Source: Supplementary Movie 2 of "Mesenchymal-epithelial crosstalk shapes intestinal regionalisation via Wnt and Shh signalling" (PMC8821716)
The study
The authors ask how mesenchymal cells and the epithelium signal to each other along the fetal mouse small intestine, using sorted cells, organoids, inhibitor treatment of embryos and whole-intestine culture.

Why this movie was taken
It documents the untreated (vehicle, DMSO) condition of the whole-intestine culture. The gut tube was dissected at embryonic day 13.5 from a PDGFRaCreERT2;mTmG mouse and cultured on a transwell for 48 h at 37 °C. With 4-hydroxytamoxifen in the culture, cells expressing PDGFRa, a mesenchymal marker, become permanently labelled with membrane GFP (green); the red Tomato of unlabelled cells is not seen in the sample frames. Single panel, showing bends of the intact tube. No clock or scale bar is visible in the sample frames, and the frame interval is not given. It is unsure whether the film spans the 48 h or is a shorter recording within or after it.

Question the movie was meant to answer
How are the GFP-labelled cells distributed in the cultured intestine, and does the tissue or its GFP pattern change during the recording?

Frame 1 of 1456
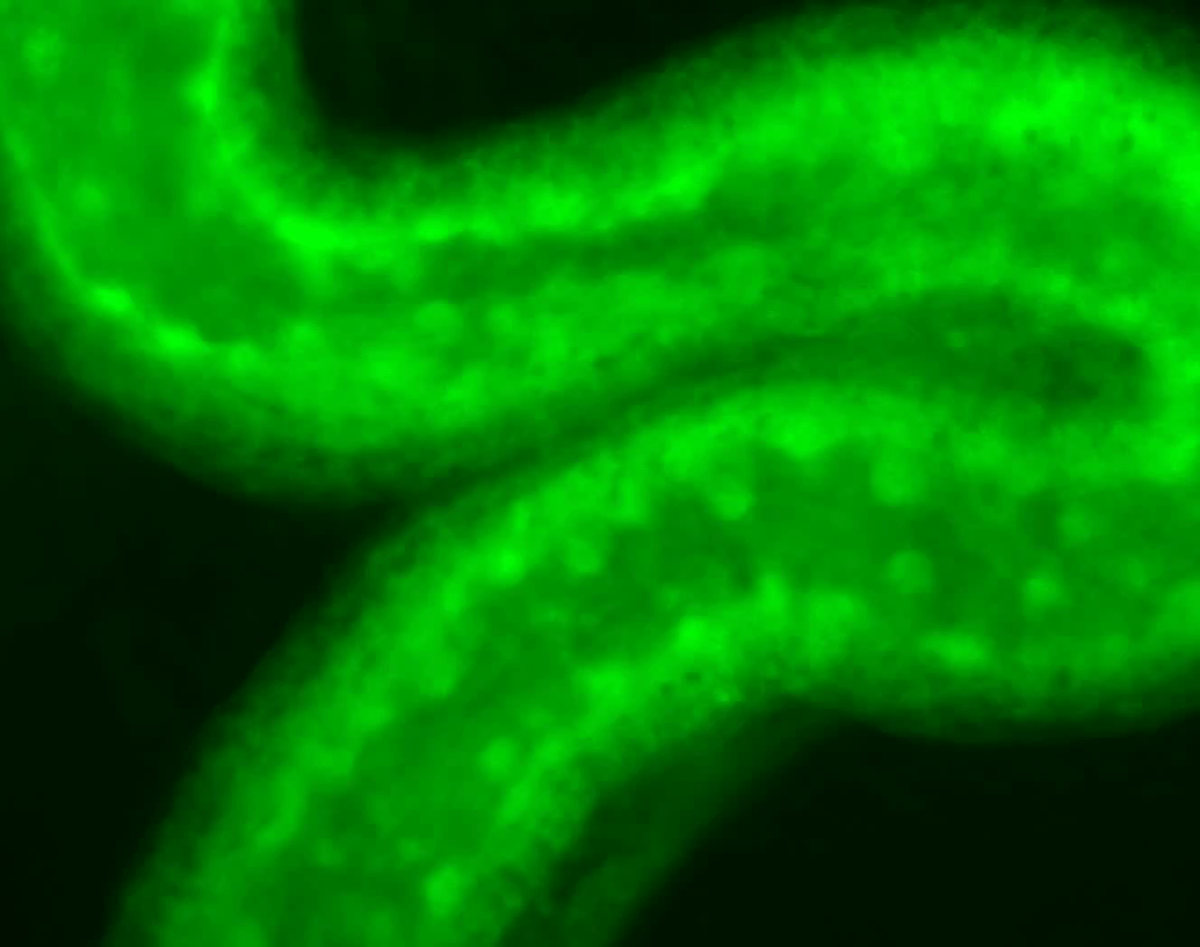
The fetal small intestine is a tube of epithelium wrapped in mesenchyme, with smooth muscle differentiating toward the outside. The two tissues instruct each other: in mouse studies, epithelial Hedgehog and PDGF ligands act on the mesenchyme, and from about E14.5 PDGFRa-high cells gather into clusters beneath the epithelium, where villi then rise. Fetal circular muscle can also contract spontaneously. This vehicle-treated gut provides the baseline for labelled-cell distribution and tissue behaviour.

Recombination has already labelled much of the mesenchyme. GFP is strongest in bands flanking a dimmer core, as expected if labelled cells sheathe an unlabelled epithelium and lumen, with blur from above and below lightening the core. The fainter outer rim is probably developing muscle and serosa with fewer labelled cells, though a thinner tube edge would also look dim. Discrete rounded spots dot the core, and scalloped bulges line its border in the lower limb; these are probably subepithelial clusters seen face-on and in profile, suggesting that villus patterning has begun. Because GFP is a permanent mark, brightness reflects labelled membrane and tissue depth rather than current PDGFRa level. Such extensive labelling suggests that filming began well after 4-hydroxytamoxifen was added. One frame cannot reveal movement or contraction.

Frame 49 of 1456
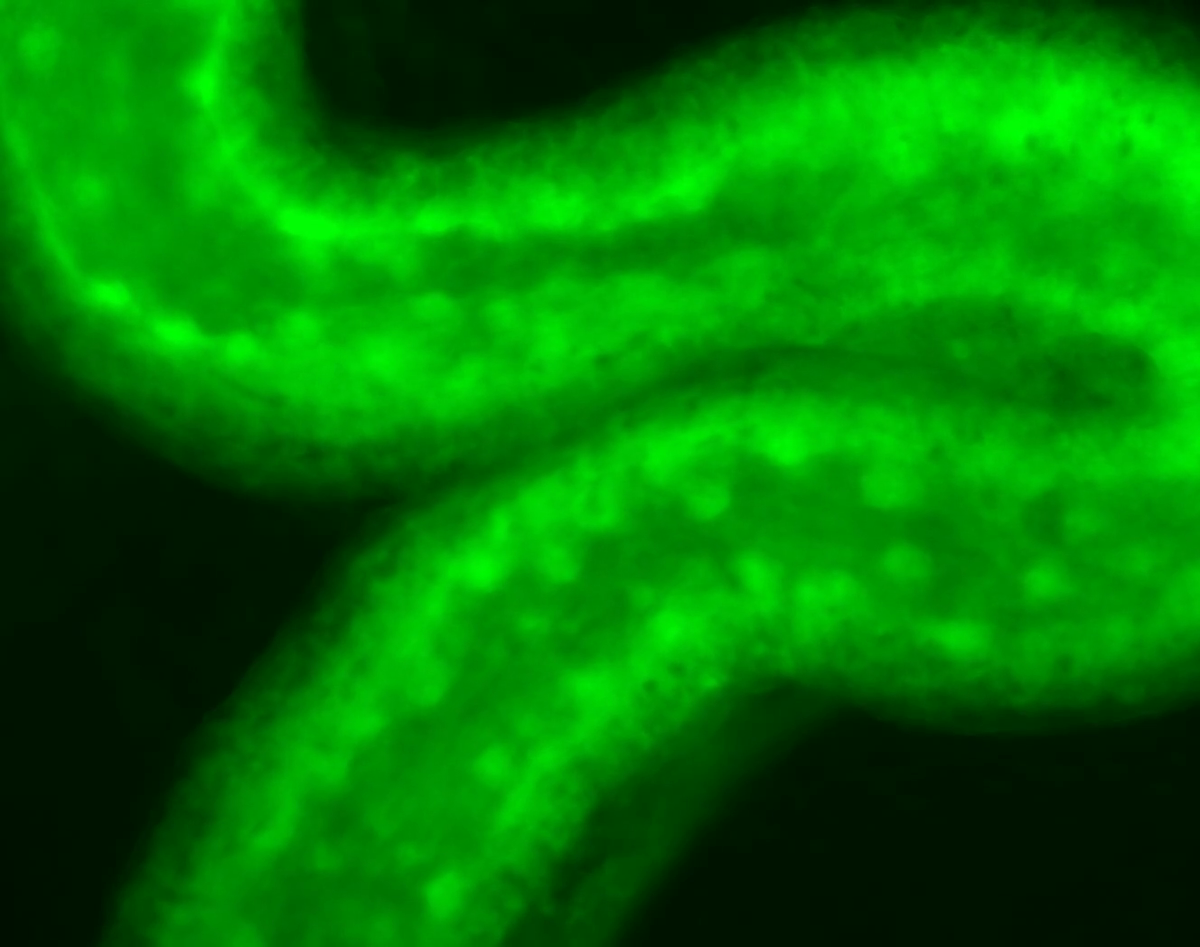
The lower limb's wall is squeezing itself between the hairpin turn and the bend, probably through circular muscle contraction. Opposite walls move toward each other and narrow this stretch by roughly a tenth, while the labelled clusters at the bend slide away from the turn and the wall between them lengthens. Narrowing with lengthening is what a circular squeeze does to nearly incompressible tissue; in other mouse and chick guts, circular contraction likewise stretches the wall lengthwise [PMC8206791].

The squeeze is local. Clusters farther along the limb barely move, so spacing closes slightly ahead of the displaced ones, and the upper limb is nearly still, so drift of the whole culture cannot explain it. Growth would have to narrow one stretch while leaving its neighbours alone, which makes it a weaker explanation, although the unknown frame interval leaves the speed open. The clusters keep their identity and relative order, with no clear new ones or change in GFP, so the labelled mesenchyme is being carried by the moving wall rather than migrating.

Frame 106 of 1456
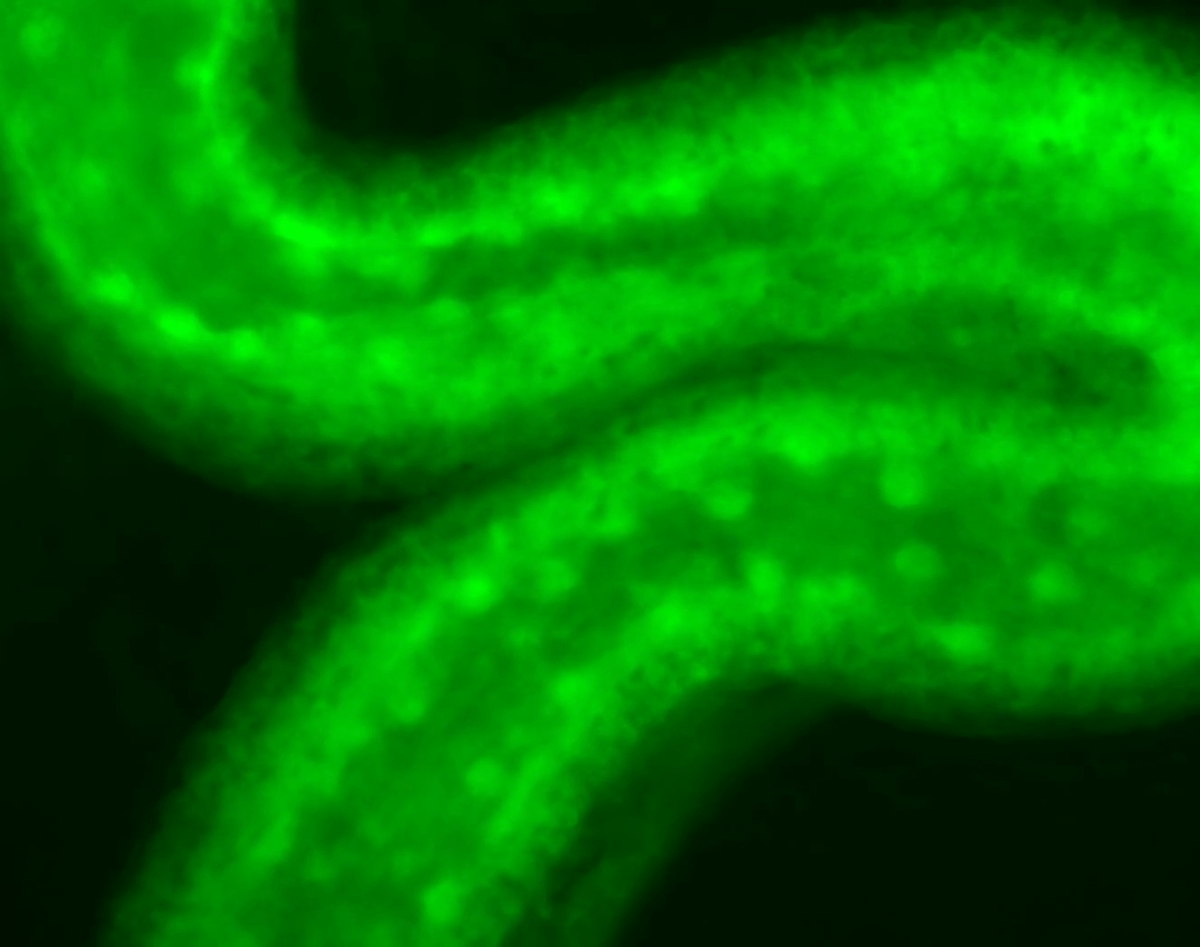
The constriction is travelling along the lower limb, away from the hairpin turn. The stretch nearest the turn is tightest first and begins to widen again, the bend is tightest about 25 frames later, and the wall just beyond the bend follows, reaching nearly full squeeze by the end. The subepithelial clusters show the same sequence: those on the hairpin side slide back toward the turn as their segment relaxes, while those beyond the bend are pushed away from it. A circular muscle contraction passed from segment to segment explains this best; in the embryonic mouse, the first such waves are myogenic and spread along the gut without neural input [PMC11363105].

The upper limb also contracts. Its bend narrows by about 8% as the outer-curve band moves inward, and a separate stretch nearer the hairpin starts to narrow too. Lumen contents are not visible, so propulsion cannot be judged. The clusters keep their identities and GFP pattern, so the labelled mesenchyme is being carried rather than reorganised.

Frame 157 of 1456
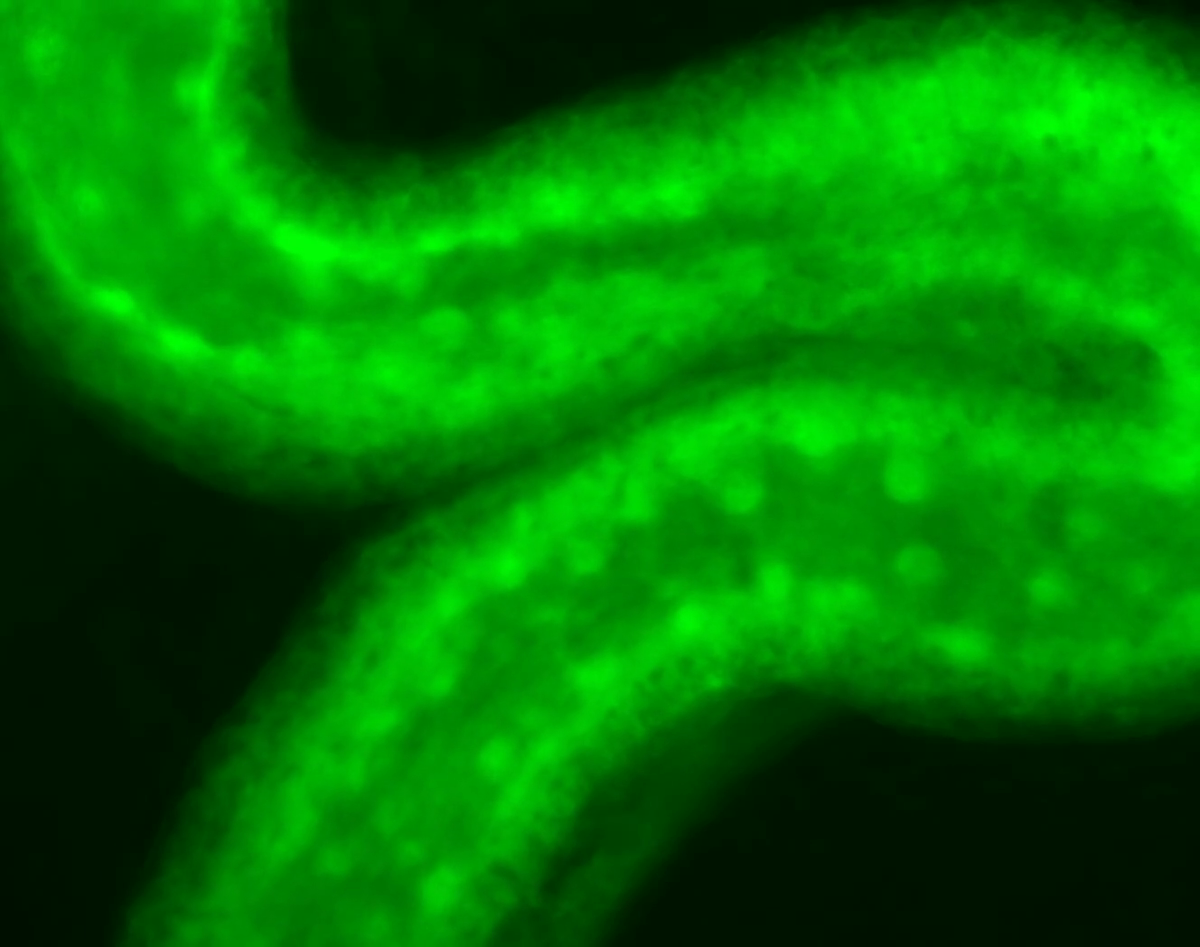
The contraction has moved farther down the lower limb. Just beyond the bend the wall reaches its tightest soon after the interval begins and then lets go, while a segment farther from the bend narrows by about 11% and lengthens. Each stretch thus squeezes as the one behind it relaxes. Clusters just past the bend recoil strongly toward the turn, and the bend and hairpin side widen and shorten again, as relaxing muscle would allow. The far segment may be the same wave arriving or a second one starting close behind it, because the wall between them narrows less.

The upper limb's bend passes its tightest point early and partly reopens, its outer-curve band moving back outward, which favours reversible muscle activity over growth. The stretch nearer the hairpin is still narrow. Propulsion remains unknown because the lumen contents are not visible. The clusters persist in order without clear new GFP, so the labelled mesenchyme is still being strained rather than repatterned.

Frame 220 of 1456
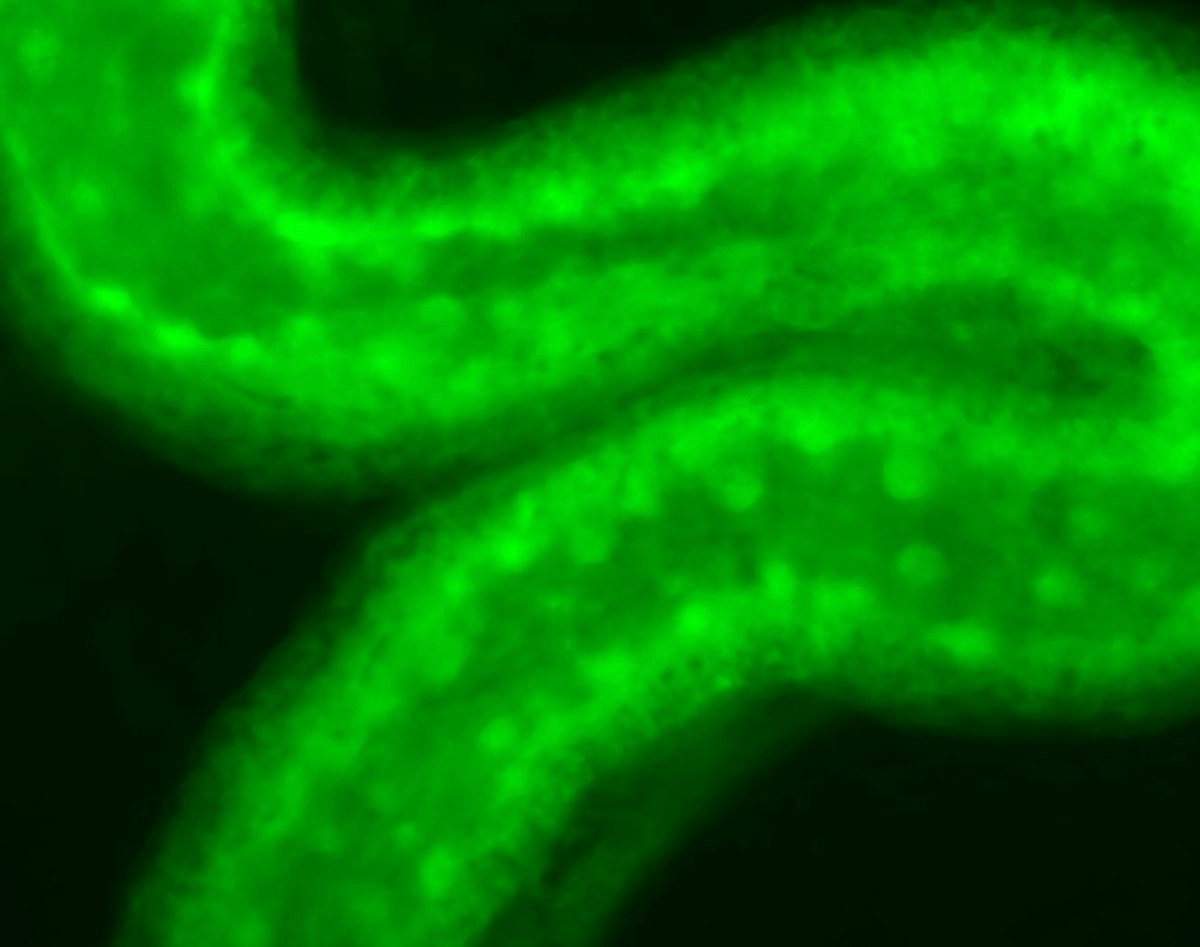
The far part of the lower limb reaches its tightest squeeze and has only begun to let go, while the wall just beyond the bend has relaxed behind it. The farther subepithelial clusters slide back toward the bend, those at the bend hold almost still, and the wall between them shortens and widens, as expected when circular muscle releases and the stretched wall recoils. This completes a sequence from the hairpin side, past the bend, to the far segment, so the contraction has visited successive stretches of one limb.

The upper limb relaxes further at its bend. Its inner-curve band and border move outward clearly more than the opposite band, so the tube widens rather than simply shifting, and the stretch nearer the hairpin widens too. Muscle relaxation is the simplest explanation, although displaced luminal fluid could also distend it; the contents are not visible, so propulsion remains unproven.

The clusters keep their order and GFP labelling, showing that the mesenchymal pattern withstands this reversible strain without evident cell rearrangement.

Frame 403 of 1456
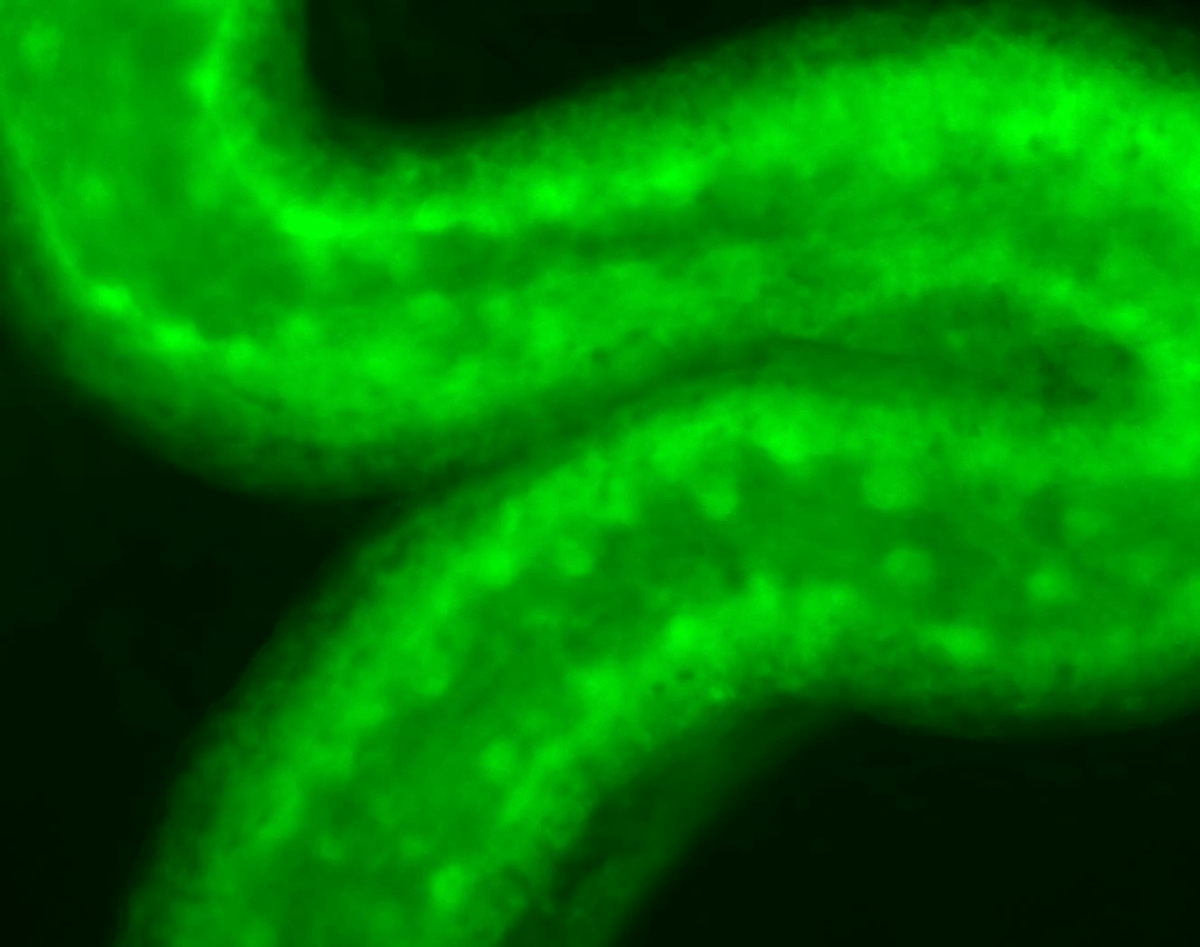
A new contraction forms on the lower limb's hairpin side and spreads toward the bend. At first the far segment finishes relaxing, and its clusters are the first to move, sliding away from the turn; the wall just beyond the bend then tightens slightly and briefly. After that the hairpin side narrows by about a tenth, first nearest the turn and some 30 frames later closer to the bend, then begins to widen again. As it squeezes, clusters at its bend end are pushed away from the turn while those nearest the turn slip back, so the segment lengthens. Circular muscle contraction passed along the wall fits this order; it fades before crossing the bend.

This repeats the squeeze seen on the same side at the start of the film, which suggests recurrent activity. The upper limb stays relaxed and nearly still, so the activity is regional.

The clusters keep their order, and no new ones clearly appear. Some look softer, probably because the wall has moved in depth, so this is no evidence of GFP loss or dispersal.

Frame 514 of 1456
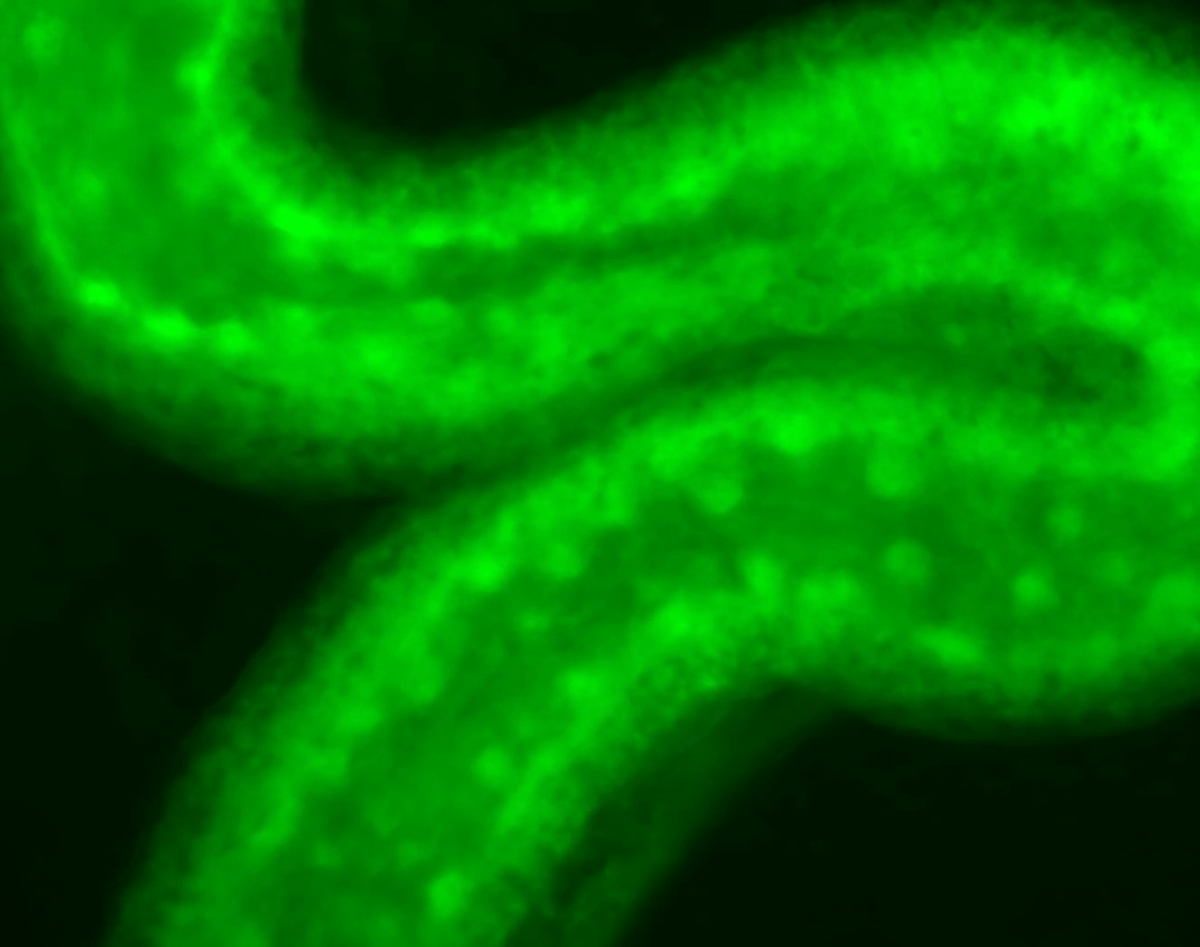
A contraction travels along the upper limb from the hairpin toward its bend. The stretch near the hairpin tightens first, about halfway through the interval, and the squeeze then moves along the limb and reaches the bend only at the end. There, the two labelled bands close on the core from opposite sides, the inner-curve border dips inward and neighbouring spots spread slightly apart, while the hairpin end is already widening. The bend stays quiet for more than half the interval because the wave has not yet arrived. Circular muscle activity conducted along the wall explains this better than sideways displacement.

In the lower limb, the hairpin-side clusters shift toward those at the bend, which hold nearly still along the tube. That segment shortens as its core widens, suggesting relaxation after its squeeze or filling by displaced luminal fluid. At and just beyond the bend the wall starts to narrow and lengthen, so a new contraction is probably building there.

Several softened clusters look distinct again, supporting a change in depth rather than GFP loss, and their order persists.

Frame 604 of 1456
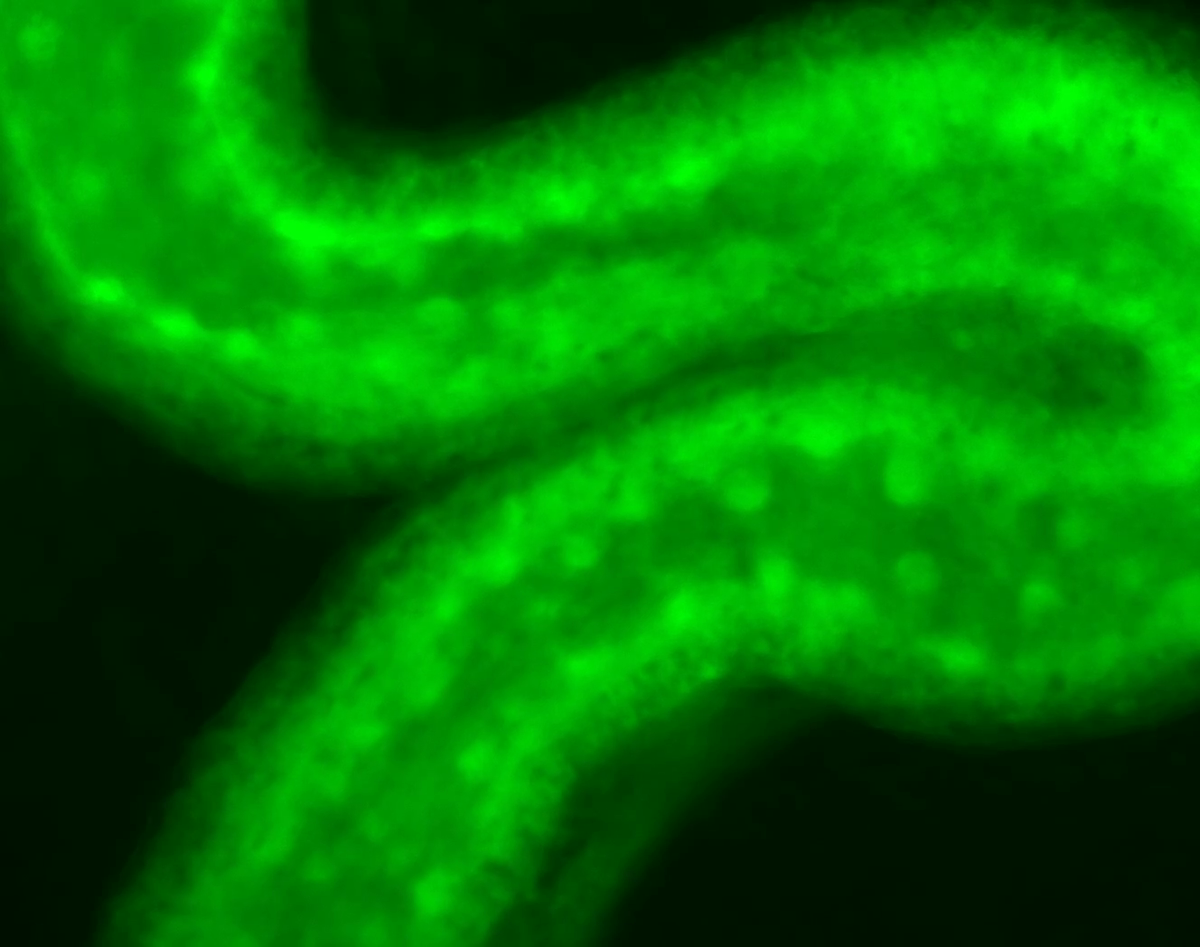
The lower limb contracts at and beyond its bend, and the constriction runs outward down the limb. The bend and the wall just past it are tightest about two-thirds of the way through; by the end they have begun to ease while the far segment, wide until then, narrows steeply. Clusters at the bend are driven toward the hairpin while the farthest ones move the other way, so the wall between them stretches. The inner-curve band presses into the core more than the opposite band, so some bending accompanies the squeeze.

The hairpin-side clusters move less than those at the bend, so spacing between them closes and that relaxed segment takes up the displacement.

In the upper limb, the wave reaches its bend: both bands close further on the core, then the outer-curve band starts back outward, while the stretch nearer the hairpin finishes relaxing. Waves therefore run away from the turn in the lower limb and toward the bend in the upper limb. Some clusters soften, probably through depth, but their order persists without clear new labelling.

